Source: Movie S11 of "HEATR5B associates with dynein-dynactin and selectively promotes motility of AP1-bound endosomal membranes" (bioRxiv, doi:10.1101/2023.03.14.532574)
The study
The authors look for proteins that work with the dynein motor and its partner dynactin, and study trafficking of membranes carrying the AP1 clathrin adaptor in human cells and Drosophila embryos.

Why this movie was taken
To view AP1 together with the trans-Golgi in a live syncytial blastoderm Drosophila embryo. The mother was homozygous for a GFP-Golgin-245 knock-in (trans-Golgi marker); Heatr5 was not mutated. AP1γ was labelled by injecting an anti-AP1γ antibody bound to an Alexa555 secondary antibody. Green is presumably GFP-Golgin-245 and red/magenta AP1γ; the caption does not state the colours. It is a single-panel crop of a longer spinning disk movie, in the upper region of the basal cytoplasm (below the nuclei). Apical is to the top. A yellow arrow, when shown, marks one AP1γ punctum. The channels were imaged in turn (exposures 0.5 s for AP1γ, 1 s for Golgin-245). The clip loops; each loop is 36.1 s of real time. No scale is given.

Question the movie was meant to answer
How do AP1γ puncta behave over time with respect to Golgin-245 structures?

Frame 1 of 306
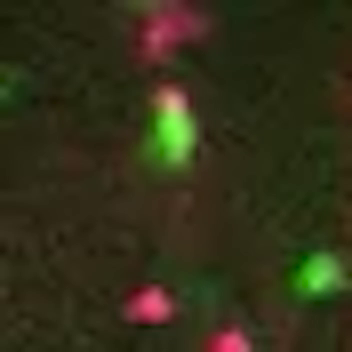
The syncytial blastoderm is one shared cytoplasm beneath a layer of nuclei. Its Golgi is not a single ribbon but many separate small units, and Golgin-245, a tethering golgin, marks their trans side. AP1 is the adaptor that gathers cargo and clathrin on trans-Golgi and endosomal membranes; its γ subunit is followed here with the injected antibody. In these embryos microtubule minus ends lie apically, near the centrosomes, and plus ends extend basally, so dynein would carry membranes apically and kinesins basally. With Heatr5 intact, the movie asks whether AP1γ puncta stay on trans-Golgi elements, leave them, or travel independently.

At the start, the two markers are mostly separate. One Golgin-245 element, elongated along the apical-basal axis, carries AP1γ at its apical end, with only partial overlap. This could be an AP1 domain on the trans-Golgi, a carrier forming there, or a separate carrier that is docked or passing. Another AP1γ patch lies just apical to it, and two compact puncta lie more basally without clear Golgin-245; these are probably carriers or endosomal membranes. A second bright Golgin-245 element lacks obvious AP1γ. A single frame cannot show movement, and because the channels were taken in turn, a moving punctum's offset could be partly artificial.

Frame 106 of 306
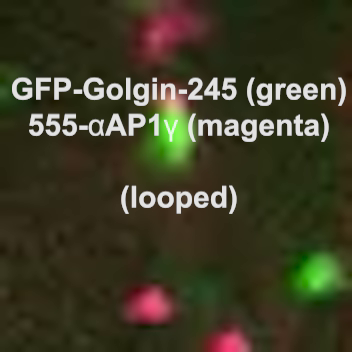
The trans-Golgi elements and AP1γ puncta show no biological change here. Every structure, including the faint background texture, is identical throughout, so this is almost certainly one held image beneath the title. Living cytoplasm would show at least some jitter and intensity fluctuation. The stillness therefore does not show that AP1γ membranes are paused or tethered to the Golgi, and it says nothing yet about motor activity.

The title does confirm the marker assignment that was presumed earlier: the elongated element is Golgin-245-positive trans-Golgi, and the signal at its apical end and the two compact basal puncta are AP1γ. The partial overlap at that apical end remains a single observation, so an AP1 domain on the trans-Golgi, a budding carrier and a passing carrier all remain possible. Shared movement, separation or independent travel once the sequence runs would help distinguish them.

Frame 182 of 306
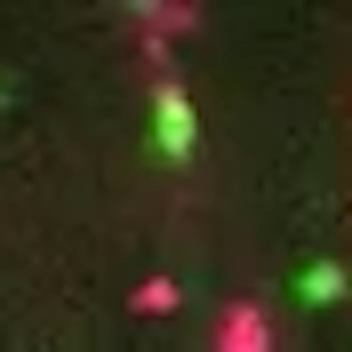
The arrow drawn on the held image singles out the nearer of the two basal AP1γ puncta, so this is the membrane the authors want followed. Only the last step of the interval, about 1.5 s of real time, shows living cytoplasm. In it the marked punctum shifts apically and the neighbouring Golgin-245 element shifts basally, while the elongated trans-Golgi element rises slightly. Opposite shifts in one field cannot come from whole-field drift, so AP1γ membranes and Golgi units are moving separately. A single step this small could still be local jiggling rather than a motor run. The other basal punctum is cut by the field's edge, so its direction is less certain.

The distinct AP1γ cap at the element's apical end has faded to a thin zone of overlap, and weak AP1γ signal stretches from there toward the apical patch. This could be AP1γ membrane leaving apically, a stretched tubule or a carrier passing by. Dynein could pull membrane in that direction, but two moments cannot establish departure, and focus drift or the sequential channels could also alter the overlap.

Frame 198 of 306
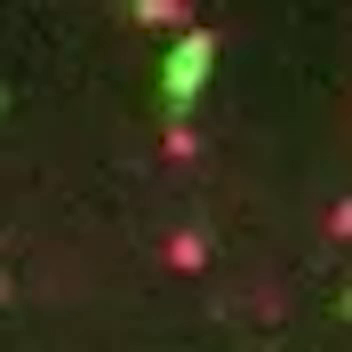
The AP1γ carrier makes a directed apical run, meets the trans-Golgi and turns back. The nearer basal punctum climbs at every step for about 9 s, covering nearly two Golgi-element lengths, while the element sinks toward it. They touch for about 3 s, and then both reverse in the same step: the element rises and the punctum retreats basally, with brief apical excursions. This goes beyond local jiggling and fits dynein drawing the carrier in and a kinesin or dynein release taking it out, though neither motor is seen. The other Golgi element does not rise, so drift is an unlikely cause.

During contact a second AP1γ spot lies in the element's basal half and then joins the apical domain. AP1γ on the element becomes roughly twice as strong as before contact, although the element also sharpens. The bright AP1γ spot then slides from the apical end along one flank, and a compact punctum appears at the basal end just as the element's AP1γ falls by about two thirds. The simplest reading is that this punctum came from the Golgi's AP1γ domain, by budding or by being left behind as the element slid apically; arrival from another focal plane remains possible. Only faint AP1γ stays at the element's leading end.

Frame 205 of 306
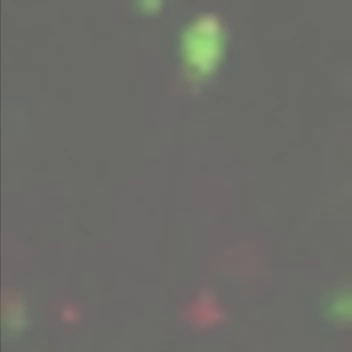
A small AP1γ membrane catches up with the trans-Golgi, while the larger one keeps moving away from it. The small punctum, nearly still before, steps apically farther than the element does and touches its basal end. Its compact signal is then replaced by a faint overlap at that tip, which soon fades. This fits dynein-driven return and recapture, or recoil along a membrane link, followed by fusion or loss of the AP1 coat. In human cells golgin-245 can capture membranes that carry AP1-dependent cargo (PMC5807400). AP1γ on the element does not rise as the punctum is lost, so coat loss or a move out of focus is more likely than merger with the coat intact.

The larger punctum continues basally, slowly at first and then faster, before wavering. That is consistent with kinesin-driven or bidirectional transport. The Golgi element stays nearly in place for about 6 s after the small punctum reaches it, then rises again by roughly a quarter of its length. Weak AP1γ remains at its apical end after the neighbouring apical AP1γ patch disappears. The final dimming is a fade in the video, not AP1γ dissociation.

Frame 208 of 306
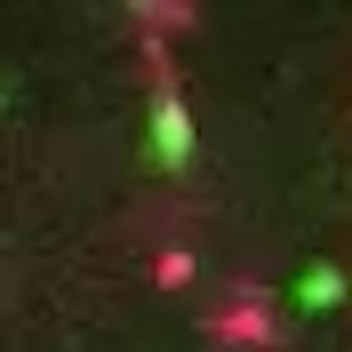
The sequence has restarted, so the Golgi element's abrupt basal jump and the apical AP1γ patch's return are a replay, not transport. Comparing the end of the run with its start does show the net outcome over about 36 s: this trans-Golgi element ended well apical of where it began, while its Golgin-245 neighbour ended slightly more basal. That supports directed, probably dynein-driven movement of individual Golgi units over whole-field drift.

In the first replayed step, the basal AP1γ puncta move apically while both Golgin-245 elements dip slightly basally. An earlier note thought such shifts might be only jiggling, but for the punctum nearer the Golgi element this is better read as the start of the approach that followed, assuming it is the same punctum. AP1γ again extends as a narrow strand from the element's apical end toward the patch. This could be a tubule or closely spaced carriers, but being a repeat, it adds no independent evidence.

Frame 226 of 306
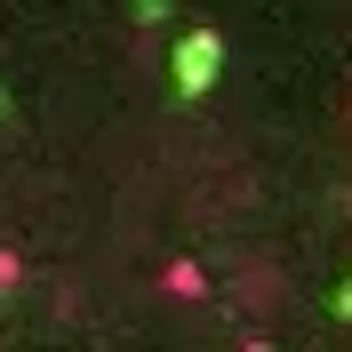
The AP1γ membranes repeat the same contacts because this is the loop replaying, so the pass confirms the order without adding independent events. The larger punctum climbs steadily to the trans-Golgi element, abuts it, then retreats basally in an irregular way: quick steps, a brief reversal, another basal stretch, a second small reversal, a slow drift and a final faster step. Such runs and reversals suit a carrier with opposing motors.

While the larger punctum abuts, the element's basal half holds a separate spot of AP1γ overlap, which joins the apical domain as the punctum backs off. Brief membrane exchange is possible, but so is a second AP1γ structure passing or lying above, because the larger punctum itself dims little. The apical domain later brightens, shifts down one flank and is replaced by a small punctum at the basal end, consistent with release from the Golgi. The element slides apically, and the small punctum first lags, then steps up to its tip and is lost. The apical AP1γ patch brightens, then shifts apically and partly overlaps another Golgin-245 element before fading or leaving view.

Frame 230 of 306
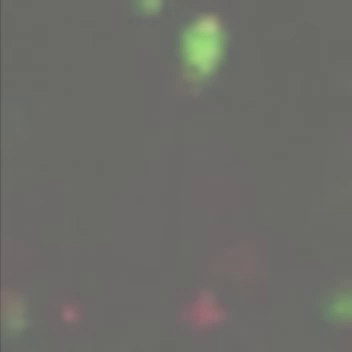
The larger AP1γ membrane ends its run well basal of the trans-Golgi, so its contact was transient. It takes two quick basal steps, then reverses slightly and wavers, as expected if kinesin and dynein act on one carrier, though neither motor is visible. This is still the replay, so it adds no independent event.

The Golgi element holds still during those steps, then slides apically by roughly a quarter of its length. The separation therefore grows from both sides. Weak AP1γ travels with the element, in its basal half as well as at its apical end, so some AP1γ stays on this Golgi unit but is not confined to the leading end.

An AP1γ punctum at the field's edge shifts slightly basally and is then lost as faint AP1γ appears beside a weak Golgin-245 structure. That could be another contact, or different membranes moving through focus. The final greying is a video transition, not marker loss.

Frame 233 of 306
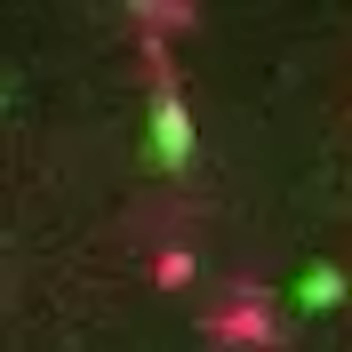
The sequence has restarted again, so the Golgi element's jump basally is a reset, and this third pass adds no independent event. In the step after the reset, the basal AP1γ punctum in line with the element moves apically while the element dips slightly the other way. The gap between their centres shrinks by about a fifth, mostly because the punctum moves. Its Golgin-245 neighbour dips too, so whole-field drift cannot explain the approach. Dynein could be drawing the carrier inward, though one step does not separate a motor run from a random excursion.

The AP1γ strand above the element is already faintly present before this step and keeps the same small bead along its length. It therefore did not form here, which weakens the earlier idea that AP1γ membrane was just then leaving apically. A beaded tubule or a row of closely spaced carriers fits better, and the blur cannot tell these apart. Its clearer signal now reflects the end of the video fade, not AP1 recruitment.

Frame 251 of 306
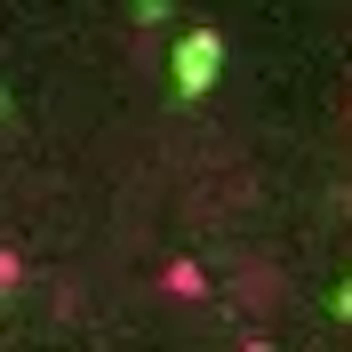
The AP1γ membranes touch the trans-Golgi only briefly, and this third pass repeats the known sequence without adding independent events. The larger punctum climbs in fairly even steps, touches the element, then retreats. Its retreat is stop-and-go, with two brief apical reversals and a near pause before a further basal step. That pattern suits opposing motors or intermittent kinesin attachment.

During contact, the AP1γ overlap in the element's basal half is separate from the punctum and disappears as the apical AP1γ domain takes over. AP1γ membrane may have shifted along the element, though focus could explain it. After the retreat the basal end looks clear, so the larger punctum probably did not leave the small one behind. Instead the brightened apical domain moves down one flank, and the small punctum appears at the basal end as most AP1γ leaves the element. This favours release of AP1γ membrane from the Golgi itself. The small punctum lags as the element rises, then steps up to its basal tip and is lost.

The apical strand shrinks to an isolated bead that then fades, favouring separate carriers or a breaking tubule over a stable link.

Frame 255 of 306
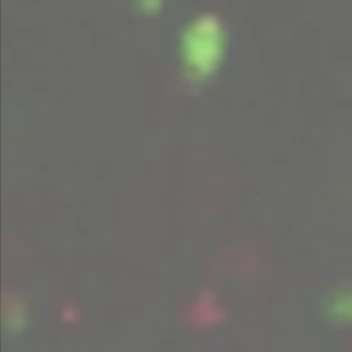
The AP1γ membranes and the trans-Golgi move farther apart as this repeat pass ends. The larger punctum takes two basal steps, the second shorter, then reverses slightly and wavers. The Golgi element stays nearly still during those steps, then slides apically with its AP1γ domain.

The reversal may not be a motor switch, as suggested earlier. In that same step the Golgi element and a diffuse AP1γ patch beside the punctum also move apically, so local cytoplasmic flow could carry all three. The Golgin-245 neighbour does not follow, which excludes whole-field drift. In the last step the element still rises while the punctum slips basally, so flow alone is not enough.

Another faint, diffuse AP1γ structure sharpens into a compact punctum, probably by entering focus. The edge punctum shifts basally before weak AP1γ appears against a faint Golgin-245 structure, consistent with contact, though its abrupt dimming leaves its identity uncertain. The last dimming is the video fade.

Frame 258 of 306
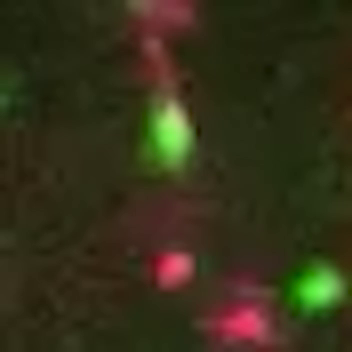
The AP1γ membranes again begin their approach to the trans-Golgi. This is the fourth pass of the same loop, so the Golgi element's basal jump is a reset and no event here is independent. In the first step, the nearer basal punctum moves apically and slightly sideways, lining up beneath the element as the element dips the other way. It also changes from tapered to compact, perhaps a deformable carrier, although blur from motion or focus could do the same.

A diffuse AP1γ haze already lies between this punctum and the Golgi element, probably out-of-focus membrane. Its presence weakens the earlier suggestion of membrane exchange, because a second AP1γ structure could supply the overlap seen later at contact.

The bead in the apical AP1γ strand stays nearly fixed as the element sinks. It is therefore not rigidly attached to the trans-Golgi, which fits separate carriers or a pliable tubule.

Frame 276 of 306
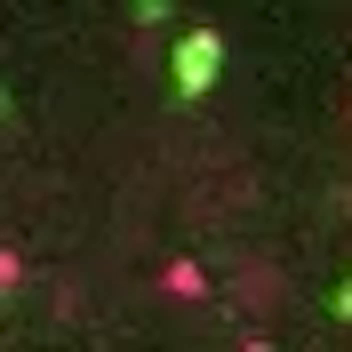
The trans-Golgi element makes a concentrated apical run while the larger AP1γ membrane retreats from it. This is still the fourth pass of the loop, so it adds no independent event. The two approach from opposite sides, touch briefly, then separate in opposite directions. The element's main rise comes after the small AP1γ punctum has separated from its basal end, then stops, while its Golgin-245 neighbour does not rise. Local flow or drift alone does not explain this, but dynein on the Golgi and a kinesin on the carrier would, although neither motor is seen. Most AP1γ has left the element with the small punctum, so only a weak signal rides at the element's apical end.

The small punctum, nearly still at first, steps apically to the element's basal tip and is lost there. At about the same stage the apical AP1γ patch, after reaching another Golgin-245 element, and a punctum at the field's edge also vanish, while diffuse AP1γ appears more basally. Such clustered losses and gains could mean membranes moving through focus, although the larger punctum and the element stay sharp. Recapture with coat loss therefore remains possible.

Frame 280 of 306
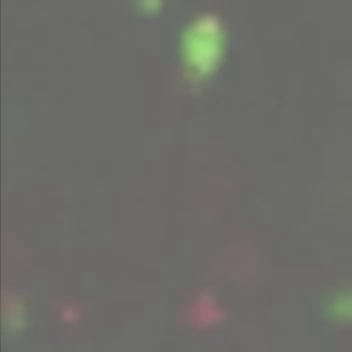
The larger AP1γ membrane withdraws from the trans-Golgi as the fourth pass of the loop ends, so nothing here is an independent event. It steps basally twice, the second step shorter, then backs up about as far as that second step and slips basally again. The Golgi element holds nearly still during the two retreat steps, then rises in a larger and a smaller step, carrying its apical AP1γ domain.

An earlier note proposed that local flow carried the element, the punctum and a diffuse AP1γ patch together, but their sideways motions now argue against one uniform stream. During the shared apical step the punctum shifts one way and the diffuse patch the other, while a small, newly sharpened AP1γ punctum also rises slightly and moves away from the larger one. Individual motor pulls or locally sheared cytoplasm fit better, though focus changes blur the patch's position.

The final greying is the video fade.

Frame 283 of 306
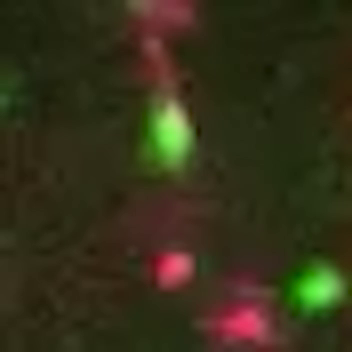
The AP1γ membranes start their approach to the trans-Golgi again. The loop has reset for a fifth pass, so the Golgi element's basal jump is not transport and nothing here is an independent event. In the first step, the nearer basal punctum advances apically and sideways into line beneath the element, while both Golgin-245 structures dip slightly basally. Dynein could be pulling this carrier, but one step cannot show that.

The other basal punctum behaves less clearly. It changes from tall and tapered to squat, with a fainter AP1γ patch just apical to it, beside the Golgin-245 neighbour. Its membrane could be stretching or splitting, or a second structure could be entering focus. Because this punctum first runs off the field's edge, the earlier statement that both puncta move apically is secure only for the nearer one.

AP1γ overlap shifts from the element's apical tip toward one flank, which suggests a domain that can turn or reshape, although the sequential channels could contribute.

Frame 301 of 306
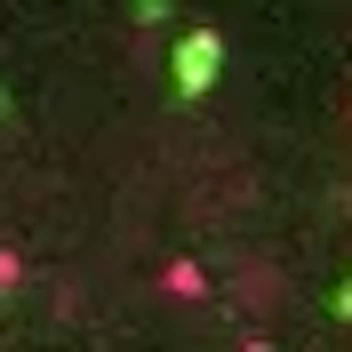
The larger AP1γ membrane makes a near-complete round trip, while the trans-Golgi element gains ground apically. This is the fifth pass of the loop, so no event is independent. The punctum reaches the element in a sustained run of similar steps, touches it, then returns to slightly basal of its start in uneven steps with brief reversals. The more regular approach suits dynein inward and the interrupted return a kinesin outward against some opposition, though neither is seen.

The element rises fastest just before it nearly stops, tilting and trailing a faint Golgin-245 tail toward the small punctum that appeared at its basal end. This punctum lags at first, then moves apically farther than the element in one step and reaches the tail's tip, where it is lost as the tail shortens. The catch-up would fit a stretched membrane link that recoils, or a separate dynein pull on the punctum; motion blur in the long Golgin-245 exposure could imitate the tail.

The Golgin-245 neighbour also shifts sideways in the same direction as the element, so local flow may add to the lateral motion. It does not rise, which leaves a dynein pull the likelier cause of the apical run.

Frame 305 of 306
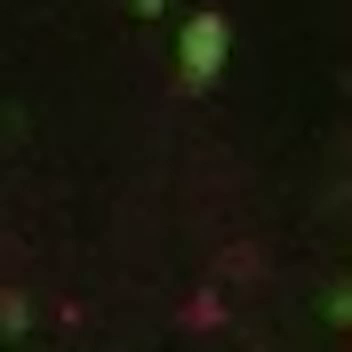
The AP1γ carrier and the trans-Golgi finish well apart, having touched only briefly. This is the end of the fifth pass, so no event is independent. The larger punctum retreats basally in two steps, the second shorter, while the Golgi element barely moves and then rises. AP1γ on the element stays weak and lies in its basal half about as much as at its apical end, so the final rise gives little reason to place a dynein pull at one AP1-bearing end.

Another weak Golgin-245 structure at the field's edge slips basally and inward over the same interval, further evidence for individual movements over a shared apical flow. The edge AP1γ punctum, whose "contact" was reported earlier, already has faint Golgin-245 just basal to it before it is lost, so an arrival or fusion need not be invoked.

Overall, the movie shows an AP1γ carrier that runs to a trans-Golgi unit, touches it and departs basally, and an AP1γ domain on that unit that loses most of its signal as a smaller punctum appears. It does not show which motors act or whether membrane passes between them. The last dimming is the fade.

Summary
In the syncytial blastoderm, separate Golgi units and AP1γ membranes share a cytoplasm whose microtubules, from other work, have minus ends apically and plus ends basally (PMC5511145). Dynein would therefore carry membranes apically and kinesins basally. The movie holds one still image, with an arrow on the nearer basal AP1γ punctum, then repeats a single 36.1 s sequence about five times (roughly 1.5 s per frame), so each event was seen once.

For about 10 s the arrowed punctum runs steadily apically, covering about two Golgi-element lengths, while the trans-Golgi element sinks toward it. They touch at about 9–12 s and then both reverse: the punctum retreats basally in fits and starts, and the element rises. AP1γ on the element is about twice as strong after contact as before. At about 20 s the bright AP1γ domain slips down one flank, and by 21 s a small punctum sits at the basal end as the element loses about two thirds of its AP1γ. The element rises fastest at about 20–27 s, pauses, then rises again at 33–36 s, ending more than one element length above its start. The small punctum lags, steps up to the element's basal tip at 27 s and is lost. A Golgin-245 neighbour ends slightly basal, so whole-field drift cannot explain the rise. No motor was visible.

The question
Partly answered. Most AP1γ puncta lie apart from Golgin-245 structures and move independently of them. One was transported apically, touched the trans-Golgi for about 3 s and moved away basally (approach: 182–188; contact: 187–189; retreat: 189–205; repeats later). AP1γ also lies on one Golgi element, but it is not simply a stable resident: much of it relocates to a small punctum beside the element (193–196), leaving a weak signal that rises with it (196–205). This fits other work in which recycling endosomes associate with and separate from Drosophila Golgi stacks (PMC7202783). The movie does not prove that contact delivers, removes or exchanges membrane. Doubts remain because there is one sequence, no scale, sequential channels, one focal plane and puncta that must be matched between frames. Loops add no replicates.

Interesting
1. The Golgi element and the AP1γ carrier reverse together at contact, and AP1γ on the element is stronger afterwards, then largely leaves as a small punctum. Contact might trigger transfer or release of AP1γ membrane. The order is clear; the causal link is a guess, because the element also sharpens and the larger carrier dims little. Test: simultaneous two-colour volume imaging of many contacts, with photoactivated cargo to detect transfer.

2. The neighbouring Golgin-245 element shows little AP1γ and does not rise. Golgi units may differ in AP1 content and in motility. Confidence is low with two elements, and focus or antibody access could mislead. Test: use endogenously tagged AP1γ, fast volume imaging and many tracked units, then inhibit dynein acutely.

3. A faint Golgin-245 tail trails from the rising element toward the small punctum, which then catches up and vanishes at the tip. A stretched membrane link might have recoiled, or the punctum might have been recaptured and lost its coat. Motion blur and focus are strong alternatives, so confidence is low. Test: super-resolution imaging with a general membrane marker and a clathrin marker.

